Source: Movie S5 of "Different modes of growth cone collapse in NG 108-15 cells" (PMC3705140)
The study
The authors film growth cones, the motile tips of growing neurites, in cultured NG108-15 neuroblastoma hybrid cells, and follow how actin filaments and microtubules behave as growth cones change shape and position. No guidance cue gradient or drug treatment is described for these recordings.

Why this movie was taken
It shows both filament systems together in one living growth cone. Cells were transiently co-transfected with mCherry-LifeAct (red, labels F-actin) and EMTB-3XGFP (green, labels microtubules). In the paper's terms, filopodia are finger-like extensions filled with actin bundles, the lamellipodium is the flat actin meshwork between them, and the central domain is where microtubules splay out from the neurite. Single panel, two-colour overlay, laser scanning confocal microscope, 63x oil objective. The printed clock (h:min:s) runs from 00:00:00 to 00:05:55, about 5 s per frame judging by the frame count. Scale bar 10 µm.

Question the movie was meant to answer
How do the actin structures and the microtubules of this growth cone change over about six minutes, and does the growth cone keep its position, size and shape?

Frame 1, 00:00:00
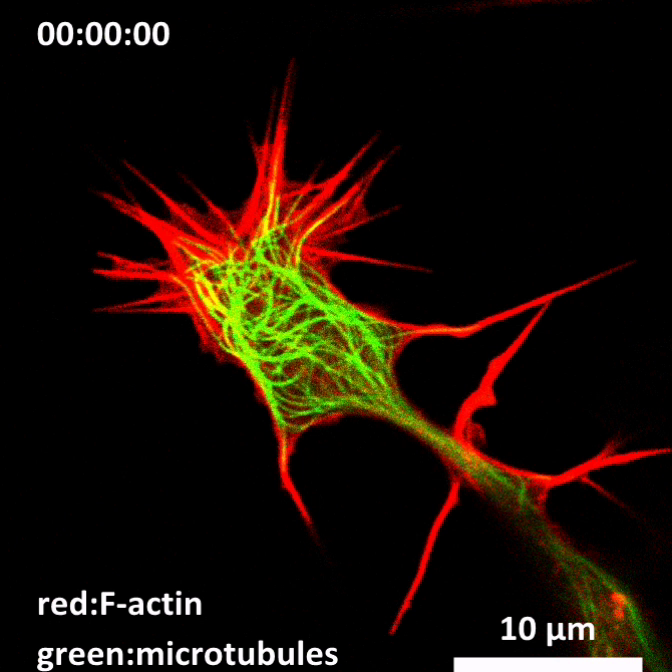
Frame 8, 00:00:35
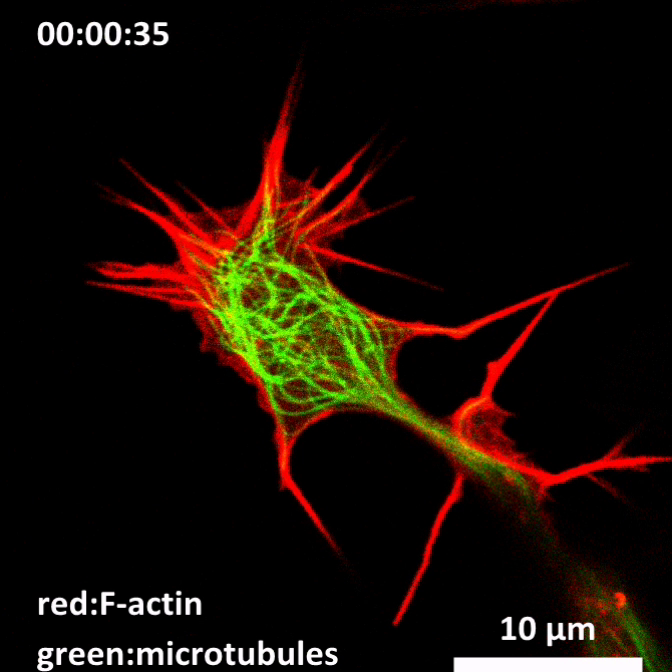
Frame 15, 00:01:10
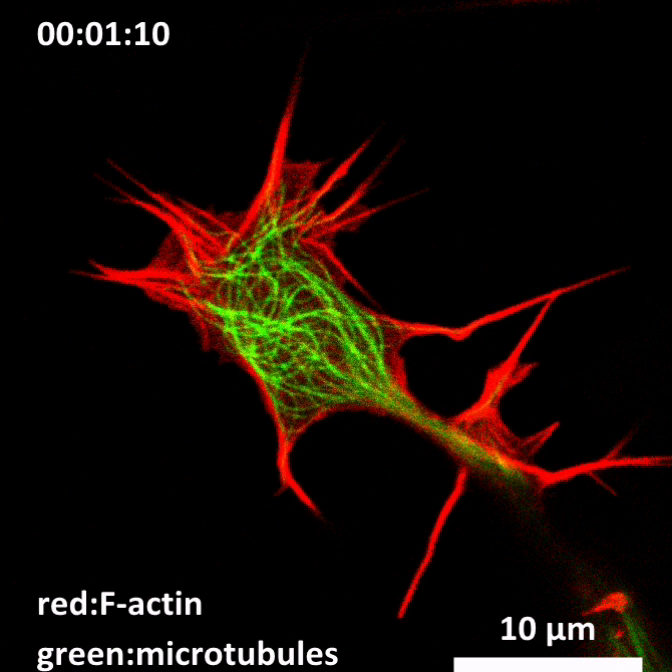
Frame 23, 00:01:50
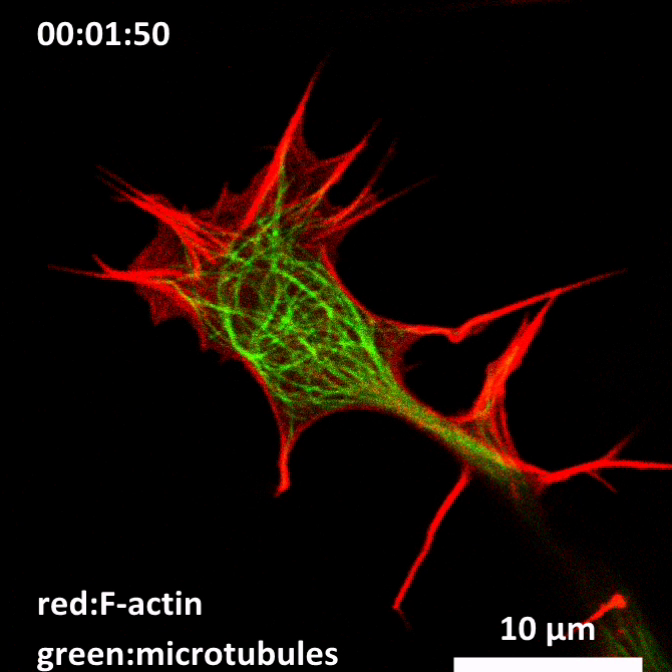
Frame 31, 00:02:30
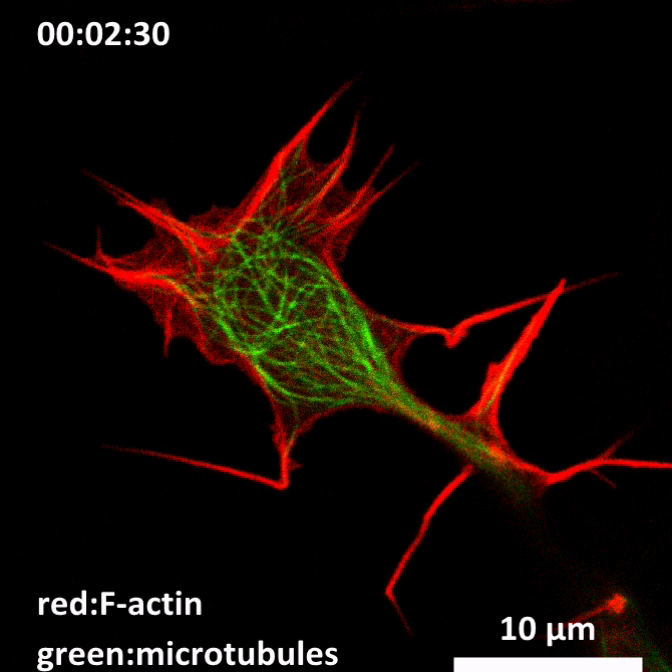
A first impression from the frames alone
The longest filopodia all sweep with the same handedness (clockwise as displayed). Seen: four long processes with different roots turn the same way. The side filopodium swings back toward the neurite and folds onto the body (frames 7-19). The outer half of the largest distal filopodium swings through roughly a quarter turn (frames 25-43). The outermost filopodium of the other cluster swings through about a quarter turn (frames 27-43). The rear process sweeps up to the body flank (frames 25-51). All four are clockwise in the image, so on opposite flanks they move in opposite directions relative to the neurite axis, which a simple rearward pull or stage drift would not produce. Known, from memory: rodent hippocampal growth-cone filopodia show right-screw rotation linked to class V myosins (Tamada et al. 2010). A rod that rotates about its own axis while touching the substrate would roll sideways with one handedness. Inference: the folding that builds the new border could be partly rotational rather than only contractile. Counterexamples are visible: the largest filopodium's neighbour bends the other way to meet it, the pointed shaft protrusion swings counterclockwise into the branch, and a short flank spike folds the other way. These are shorter or tied to veil, but four against three in one cell is not a statistic.

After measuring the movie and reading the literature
Nerve-tip spikes show no proven folding handedness
Four long actin spikes around this nerve growth tip do end up swinging clockwise, but across the two filmed collapses with long free spikes the count is only 5 of 8 clockwise, so the films show the inward folding the paper already reports and do not establish a one-handed rotation.

When this growth cone collapses, its long actin spikes swing sideways and lie down along the body. The first reader saw four swing clockwise and asked whether filopodia rotate with a built-in handedness. The tests that would decide this (three-dimensional imaging of many cones with known orientation, with and without myosin V) cannot be run on these films.

The four swings are real. The side filopodium turns 34° clockwise, the outer half of the largest distal filopodium 88°, the outermost left filopodium 89°, and the rear process finally 73°. Drift is an unlikely cause: neighbours hold still and most sampled frames register to about a pixel. The last four frames copy frame 72.

A handedness rule is not shown. The rear process first turns 20° counterclockwise, leaves the focal plane, and reappears whole on the other side between frames 23 and 24, so most of its turn is unseen. A fifth long process was left out: its outer part kinks counterclockwise and later partly returns, while its inner part turns 36° clockwise. That counterexample is weak, since its first step is inferred and its tracked part ends net clockwise.

Movie S4 is the natural repeat. Its bottom filopodium turns counterclockwise from 89° to 26° and ends flat on the rear border. Its lower-left filopodium turns 54° clockwise. Its upper-left bundle turns about 24° clockwise, drops out of focus, and comes back about 85° counterclockwise. The tally for the two cones is 5 clockwise to 3 counterclockwise of 8 processes; a clockwise S6 bundle makes it 6 of 9. That leans clockwise, as does a selection-free measure in the middle of the main movie, but the sample is within chance and that measure fails its mirror control in the other movies.

The simplest account, inferred, is local folding: a bundle weakens at one point, loses its grip, and falls toward the nearest flank or neighbour. The paper reports this as fold collapse. Its Fig. 6 shows this cone and notes that the rear filopodium bends out of the imaging plane. It considers central contraction insufficient and suggests gelsolin and local myosin, untested. The text read does not mention handedness.

Right-screw rotation of growth-cone filopodia is published, with re-attachment on the right proposed for flat substrates; a biased spin is measured in other cells; and kinked growth-cone filopodia are linked to cofilin-decorated actin. A weak bias cannot be excluded here. Nothing in the movies requires it.

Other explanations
(a) Right-screw rotation by class V myosins biasing the falls: untested, about 10-15% as a weak contribution. For: published in growth-cone filopodia with re-attachment on the right proposed (PMC5736583); the CW lean of the counts; two processes visibly leave the plane. Against: those two return with opposite displayed senses; the rear process reverses sign; no axial spin can be resolved in one plane.
(b) Rearward pull along the neurite alone: does not explain the left outer filopodium swinging away from the neurite (seen), as the first reader said.
(c) Stage drift or whole-cell rotation: unlikely; neighbouring processes stay still (0°, -4°) and most sampled registrations are near zero.
(d) Focus and projection: real for the rear process (f14-23) and lower shaft filopodium, leaving part of their path unseen; does not explain the distal sweeps.
(e) Chance plus selection of four processes in one cone: fits the 5-to-3 count; not separable from (a) with this sample.

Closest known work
Nearest: PMC3705140 (source, opened): same cone, same folds; no handedness.
PMC5736583 (Tamada & Igarashi 2017, passages opened): growth-cone filopodia retract with right-screw rotation (8 growth cones, 3D) and are proposed to re-attach on the right side on flat substrates, with myosin V. Same: out-of-plane swings. Differs: significant bias there, mixed signs in one plane here.
PMC8960877 (passages opened): of 68 filopodial tips 51% counterclockwise and 9% clockwise seen from the tip, 40% undetermined; myosin Va, Vb or X depletion slows rotation; other cell types.
PMC9068697 (passages opened): filopodia kinking near 90° in growth cones at cofilactin regions; no handedness.
Tamada 2010 J Cell Biol: tried as PMC2819690, not in the open collection.
Left as new: only the tally of fold directions (5 CW, 3 CCW in 2 cones), which establishes nothing.

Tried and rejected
Selection-free ring cross-correlation with a mirrored control: the sign did not reverse in S4 or S6, so it fails its control there. In the main movie it did reverse: f24-48 +0.37°/step, mirrored -0.34, counts 32 CW to 24 CCW (24 to 26 mirrored); near zero in f1-24 (15 to 16) and f48-72 (+0.06, 22 to 13). These lean against my reading and are reported, though the method is unreliable.
Fixed-pivot tracks of S4 bottom, S4 right, S4 mid-left and S6 top lost the ridge; S4 bottom was redone by line fit, the rest are not used. The S4 upper-left start was also off the ridge; its later part agrees with the images. Shaft-protrusion tracking missed the early CCW swing that the reader lists, so it is neither confirmed nor denied. Searches found no handed folding in NG108-15.

